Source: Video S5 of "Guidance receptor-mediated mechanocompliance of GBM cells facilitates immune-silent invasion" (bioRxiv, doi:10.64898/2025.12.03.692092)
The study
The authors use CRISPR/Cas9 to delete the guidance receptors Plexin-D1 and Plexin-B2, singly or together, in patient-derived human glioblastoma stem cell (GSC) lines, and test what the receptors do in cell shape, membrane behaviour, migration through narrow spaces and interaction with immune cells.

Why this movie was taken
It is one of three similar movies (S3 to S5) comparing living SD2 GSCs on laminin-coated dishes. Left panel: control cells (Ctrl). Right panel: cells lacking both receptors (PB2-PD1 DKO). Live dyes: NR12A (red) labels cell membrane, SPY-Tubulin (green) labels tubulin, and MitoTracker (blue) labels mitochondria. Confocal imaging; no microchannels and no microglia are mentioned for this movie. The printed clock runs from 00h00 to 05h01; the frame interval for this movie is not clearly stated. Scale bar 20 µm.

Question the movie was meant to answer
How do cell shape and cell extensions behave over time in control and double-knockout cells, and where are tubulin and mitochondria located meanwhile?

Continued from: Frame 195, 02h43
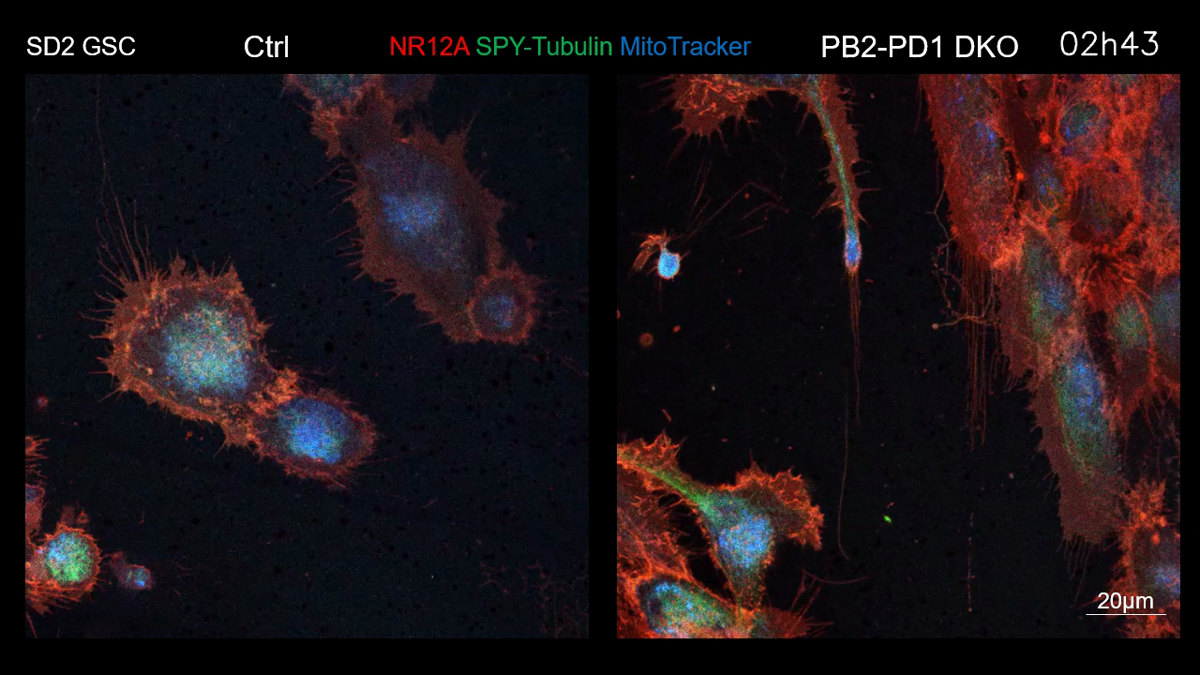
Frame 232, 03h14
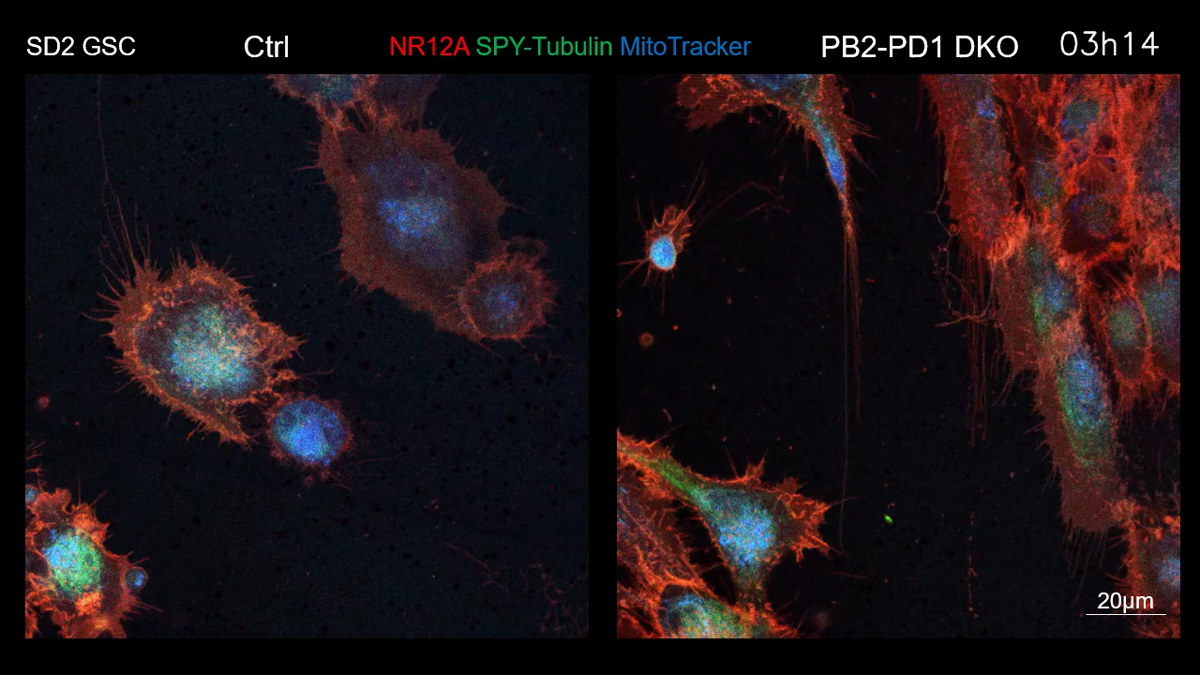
Control cells trade contacts while they remodel locally. The large cell and its attached neighbour part: their ruffled bridge thins to fibres as the neighbour draws in its lamella and rounds up, its mitochondria packed around dark areas. Meanwhile the large cell extends membrane past the neighbour's side and, by 03h04, a second flap nearer its middle. Actin-driven protrusion probably shifts as adhesion to the neighbour weakens. The rounded lower cell respreads with spiky ruffles, reaching the tiny cell beside it, which briefly raises a membrane flap; this weakens my suggestion that it was dying. The upper cell and its round neighbour also spread.

The long double-knockout process retracts by another 22 µm or so, now faster, at about 0.7 µm per minute. Its compact mitochondrial bulb stretches into a streak inside a widening, tapered shaft, leaving long fibres behind. The process is becoming an ordinary tail as its contents near the cell body; fewer remaining adhesions could explain the quickening. By 03h14 fine protrusions of the lower knockout cell touch the far end of the longest fibre. The small mitochondria-rich cell (or fragment) moves about 3 µm toward a new spiky fan, so it repolarises after its pause. The lower knockout cell's lamella narrows to spikes, while its tubulin-rich process persists.

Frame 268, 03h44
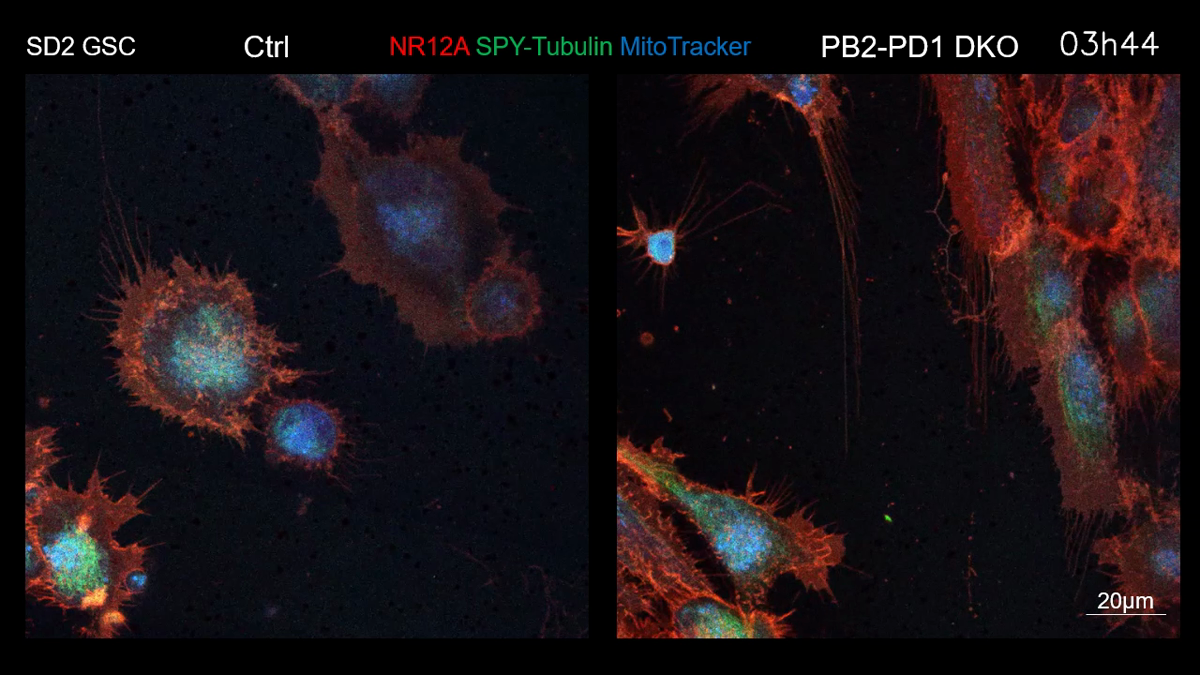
The long double-knockout process has almost finished retracting. Its mitochondria move another 19 µm or so into the cell body, at about 0.8 µm per minute until 03h29 and more slowly afterwards, and the tapered shaft collapses into a fan of membrane fibres converging on a short stub. Without either plexin, this cell can still complete a retraction of many tens of micrometres, leaving its last attachments to yield late.

The lower knockout cell extends a pointed front across the far end of the longest fibre. By 03h24–03h29 the end of the fibre is bent toward this front and ends on it, and by 03h34 that far stretch is gone. The front probably pulled the fibre loose, broke it or took up the membrane, rather than the fibre simply failing by itself. The cell then replaces the point with a wider lamella, while tubulin remains strong in its opposite process. The small mitochondria-rich knockout cell (or fragment) folds in its spiky fan, rounds up and raises membrane on another side, so its latest polarity is again short-lived.

Among controls, the large cell reaches toward its former neighbour until about 03h24, then draws that lip in and becomes rounder. The lower cell spreads a spiky lamella roughly 10 µm outward, with mitochondria and tubulin still central, as expected for actin-driven protrusion.

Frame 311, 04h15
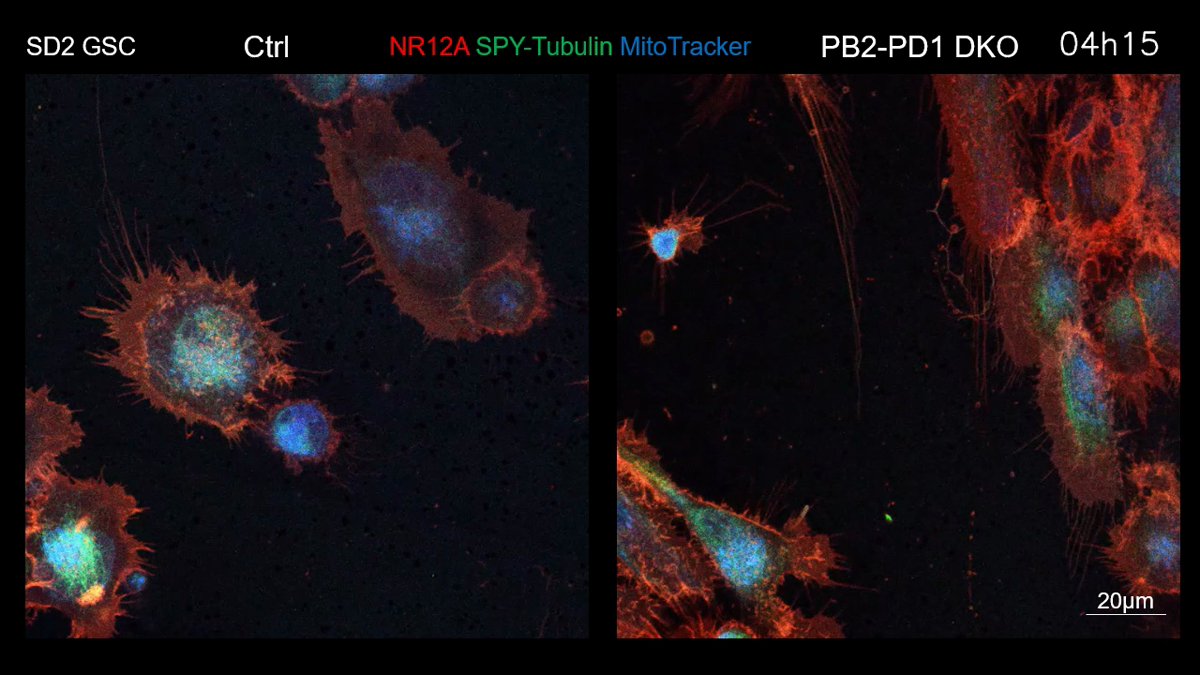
The long double-knockout process completes its withdrawal: its mitochondria and stub pass out of view by about 04h00, leaving a fan of membrane fibres still anchored to laminin. The fibres outlast the process that laid them down, so their adhesions probably yield later than its main body retracts. The tapered cell's tail, by contrast, now barely moves. Where it abuts its neighbour, a persistent membrane-rich ruffle may mark overlap or resistance.

The lower knockout cell becomes teardrop-shaped as its tubulin-rich process narrows and its opposite lamella shrinks. Its neighbour also withdraws, opening a gap between them. The process keeps its tubulin, consistent with a microtubule core that resists collapse. Clustered knockout cells spread membrane into the gap between them, while the small mitochondria-rich cell or fragment shifts its spiky fan to another side, hardly advancing.

Among controls, the large cell fills in its fibre-studded margin with a broader rim free of mitochondria, while its former neighbour stays round. The upper cell elongates, broadening its upper end and still bordering its round neighbour.

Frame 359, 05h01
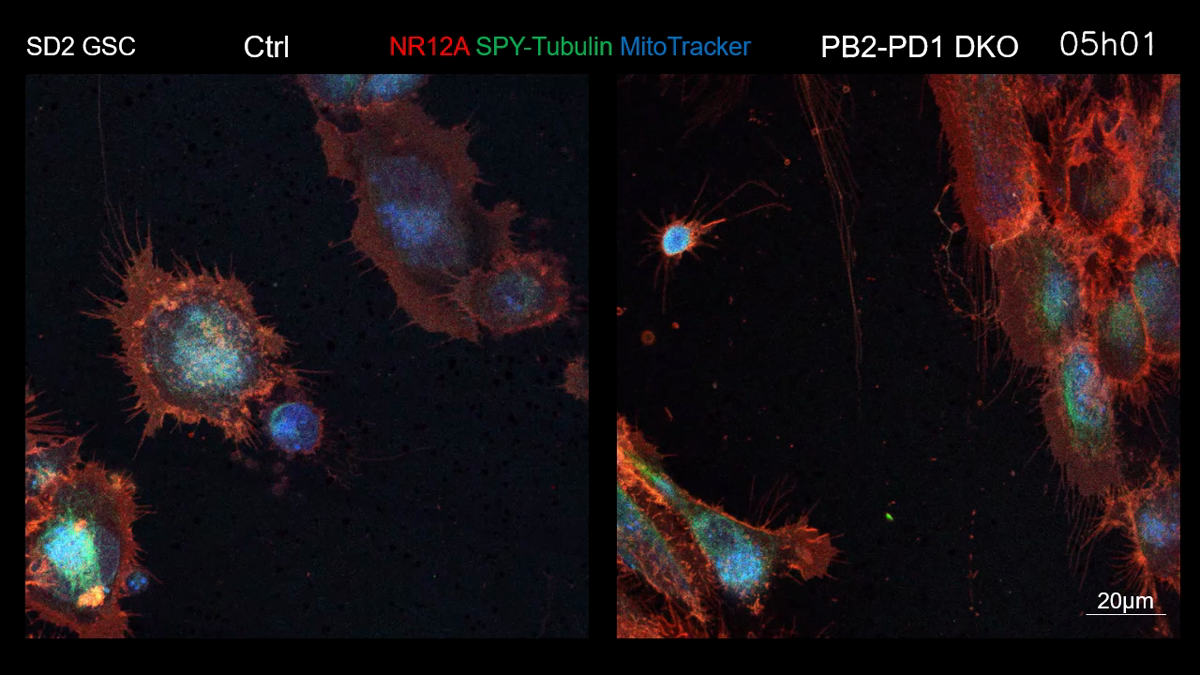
Control cells end the movie still remodelling locally. The large cell pushes a pointed lamella several micrometres outward by about 04h30, holds it, then draws it back by 05h01, while its upper margin spreads among the old anchored fibres. Its tubulin and mitochondria stay central throughout, supporting actin-driven edge turnover. Its round former neighbour moves back beside it, leaving faint membrane fragments. The upper cell's round neighbour flattens outward, so that rounding was reversible.

Among the double knockouts, the fibres left by the long process thin out but still mark its path, probably as adhesions release or membrane breaks. The small mitochondria-rich cell or fragment moves about 3 µm as its fan collapses into spikes. The lower knockout cell keeps its tubulin-containing process and draws its opposite lamella into a stalked fan. The tapered tail stays nearly still.

In this field, both genotypes protrude and retract; the knockouts' clearest difference is their longer processes, which persist for hours. One field cannot show how general that is.

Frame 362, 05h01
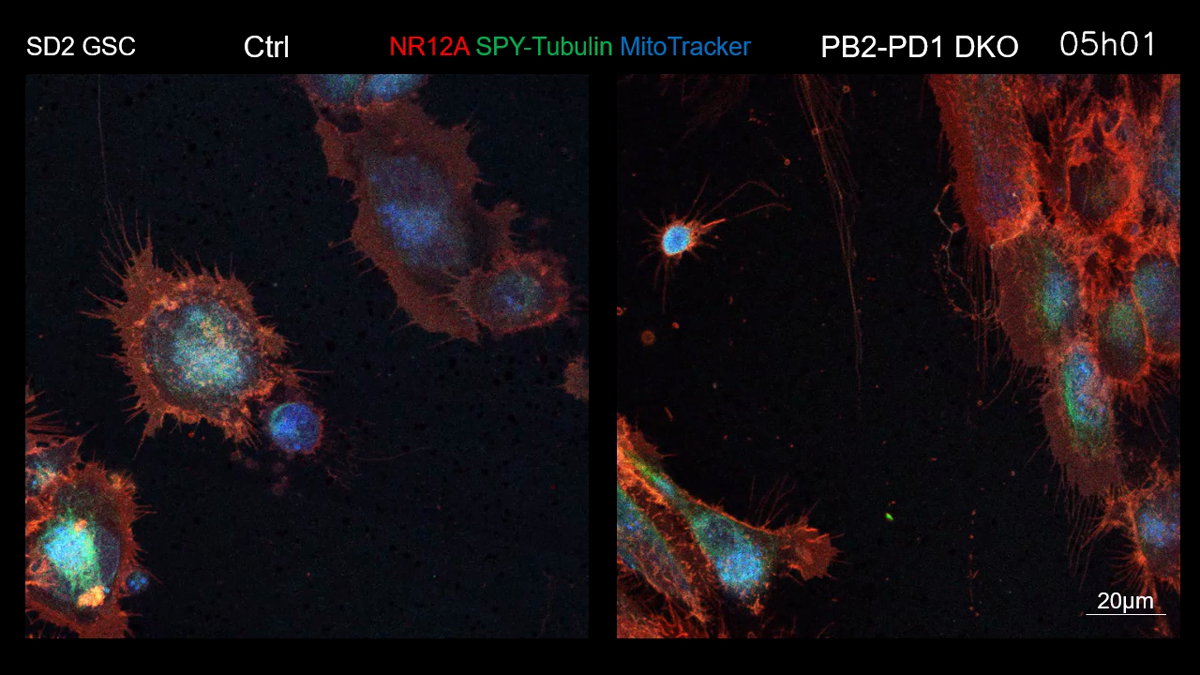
Neither genotype changes here: the clock stays at 05h01 and every cell edge, fibre and mitochondrial cluster keeps its place, so this is the same final moment held, not a pause in cell activity. The stillness says nothing about stability of the fibres or the tapered tail.

The held view shows the end state. Control cells keep tubulin and mitochondria central within spiky, mitochondria-poor margins. Among the double knockouts, the lower cell still has its tubulin-containing process, and membrane fibres mark where the long process withdrew.

My last summary needs narrowing: the difference in long, lasting processes rests mainly on two knockout cells, and one of those processes retracted out of view by about 04h00. Losing both plexins therefore may favour elongated shapes, but this field does not show that it blocks retraction, and differences in starting shape or local crowding could also contribute.

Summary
Glioblastoma stem cells on laminin move by protruding thin membrane, gripping the substrate and pulling in their rear. Actin and actomyosin probably drive this but were not labelled. Control cells stayed mostly broad or round from 00h00 to 05h01. They turned over mitochondria-poor margins, swapped contacts and pushed membrane back among their own anchored fibres. One rounded up by about 01h32 and respread from 02h53.

Several double-knockout cells began elongated. One process over 100 µm long, with a tubulin core, gathered mitochondria into a bulb by 00h40, its end lying against what was probably a neighbour's lamella. The bulb let go after 01h26 and ran about 37 µm by 01h42, then climbed at about 0.5 µm per minute, quickening to about 0.8 by 03h29 as it neared its cell body, and left view by about 04h00. A tapered knockout tail withdrew more than 50 µm, mostly before 02h12, then nearly stopped beside a neighbour. Another knockout cell carried a tubulin-rich process, clear by 01h11, and kept it to the end. A small mitochondria-rich cell or fragment repeatedly changed direction. Membrane fibres outlasted the parts that made them.

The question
Control cells kept compact shapes with short, quickly changing extensions, while tubulin and mitochondria stayed mainly central (00h00, 00h56, 03h44, 05h01). Some double-knockout cells carried much longer processes, containing tubulin and sometimes mitochondria, that lasted for hours (00h00 to 02h12). Their thin lamellae and fibres, like those of controls, held little of either. Knockout cells could still retract: the long process had shrunk to a stub and fibres by 03h44, and the tapered tail had withdrawn, though that cell's other end was out of view.

The movie answers partly. It shows shapes and locations well, but the genotype difference rests on a few cells in one field per genotype, with unequal crowding and starting shapes. A second field from the study (Video S4) also shows a knockout cell with a long tubulin-containing process that shortens over five hours, beside mostly compact controls. In other glioblastoma cultures, long protrusions with microtubules and mitochondria are called tumor microtubes (PMC12916726). Plexin-B2 knockout stem cells from the same lines showed a trend toward less phosphorylated myosin light chain (PMC7846610), so a weaker cortex may favour long processes; this movie does not measure tension.

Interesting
1. Knockout fibres outlast retraction. The tapered tail's longest fibre snapped by about 02h33, and its far part became a row of dots that lasted to 05h01. The dots may be adhesive remnants or migrasome-like vesicles, which form as swellings on retraction fibres (PMC9950420). I am confident of the break and the dots, not their identity. Control fibres also lasted for hours, so persistence alone is not a knockout trait. Test with integrin and tetraspanin-4 reporters and electron microscopy, in both genotypes.

2. The long process retracted at about 2.4 µm per minute, then five times slower, then gradually faster. This could be tension release, followed by contraction against adhesions that become fewer. The phases are clear in one process; the mechanism is a guess. Test with laser cutting, myosin inhibition, mild microtubule depolymerisation and traction-force imaging.

3. The small mitochondria-rich knockout body, only about 7–16 µm long, protrudes, moves and repolarises without a distinguishable nucleus. It could be a motile cell fragment, but a small intact cell is equally possible. A DNA dye would decide; earlier imaging could show whether it pinched off a larger cell, and counts would show whether plexin loss matters.

